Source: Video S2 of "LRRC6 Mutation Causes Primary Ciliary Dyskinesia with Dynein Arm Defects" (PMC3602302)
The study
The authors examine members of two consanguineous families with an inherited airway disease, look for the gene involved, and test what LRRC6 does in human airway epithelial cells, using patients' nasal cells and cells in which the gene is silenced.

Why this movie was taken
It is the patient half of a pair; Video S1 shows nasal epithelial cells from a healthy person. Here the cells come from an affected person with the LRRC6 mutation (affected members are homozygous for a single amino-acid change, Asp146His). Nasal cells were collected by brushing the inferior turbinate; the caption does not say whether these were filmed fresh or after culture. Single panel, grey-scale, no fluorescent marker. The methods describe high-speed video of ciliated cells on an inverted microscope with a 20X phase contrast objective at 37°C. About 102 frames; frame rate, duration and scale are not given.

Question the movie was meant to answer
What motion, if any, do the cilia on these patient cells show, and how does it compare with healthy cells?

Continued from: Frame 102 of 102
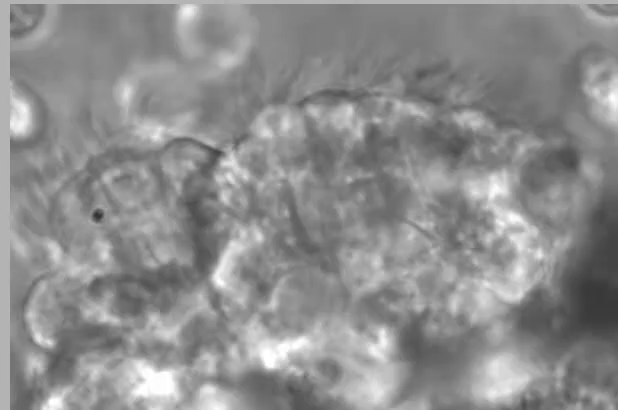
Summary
Multiciliated airway cells move mucus when axonemal dyneins use ATP to slide microtubule doublets and that sliding is converted into bending. Other work places LRRC6 in cytoplasmic preassembly of the dynein arms. In this clump of patient nasal epithelium, the cells have built cilia: fringes stand on the apical edges of both cell groups from frame 1. The tissue jumps between frames 1 and 2 and again at frame 53. After each jump it drifts sideways by less than a fifth of a tuft's visible length, with small to-and-fro hops along the ciliary axis. Through all of this the larger group's tufts stay locked to the cells beneath them, and the smaller cluster's shafts, clear after each jump, show no stroke. Loose cells mostly hop in the same frames but by different amounts, and some slide slowly past the clump, as vibrated, drifting medium would move them. The jumps also reset the loose cells and focus, so the clip is probably replayed: frames 61–102 largely match the stretch from frame 2 to about 42, and frame 1 matches the end of the first pass. The hops do not recur in step, so the two passes probably sample different moments. Elapsed time is unknown because no frame rate is given. Failed dynein-arm assembly would explain these passive shafts, but the movie does not show it.

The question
The patient's cilia show no resolvable beating. Tufts on the larger group follow their own cells to within about one hundredth of a tuft's visible length from frame to frame, and no part of either fringe moves independently of the cells. In the healthy cells of Video S1 the fringe changes posture between nearly all successive frames while the cell bodies stay almost fixed: neighbouring frames correlate at about 0.5 in the fringe and above 0.9 in the bodies, against about 0.99 in both for the patient once drift is removed.

The pair therefore answers both the motion and the comparison clearly: healthy cilia beat vigorously and these do not, except for a possible very small flicker or a pause longer than the clip. Beat frequency cannot be given, because neither movie's frame rate is known. The movie does not establish cause, since viability and ATP were not tested, and it shows one clump. Immotile cilia with loss of both dynein arms are the usual finding in LRRC6 disease (PMC11171568).

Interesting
1. Immotile cilia remain upright, with neighbouring shafts often sharing a lean while tufts differ (frames 30, 54). Assembly and axonemal stiffness may survive without motor force. In mice lacking Lrrc6, tracheal cilia have normal length and number but randomly oriented basal feet (PMC10273532). I am fairly confident of the upright posture here, much less of misalignment, because brushing and viewing angle affect lean. Basal-foot orientation in electron micrographs, against healthy cells, would test it.

2. No resolved tuft keeps even a weak flicker, so one amino-acid change may remove nearly all LRRC6 function. Yet Lrrc6-null mouse cilia lose only part of their outer and inner arms and still hardly move (PMC10273532), so stillness need not mean every arm is gone. Confidence is high for stillness, low for that cause. Dynein-arm staining, faster imaging, wild-type and Asp146His rescue, and ATP given to permeabilised cilia would separate missing motors from ATP shortage.

3. The smaller cluster carries a rounded bleb that keeps its size throughout. It could be brushing damage, early cell stress or a normal rounded cell. I am unsure which. A viability dye during filming, with healthy brushings handled identically, would show whether poor health contributes to the stillness.

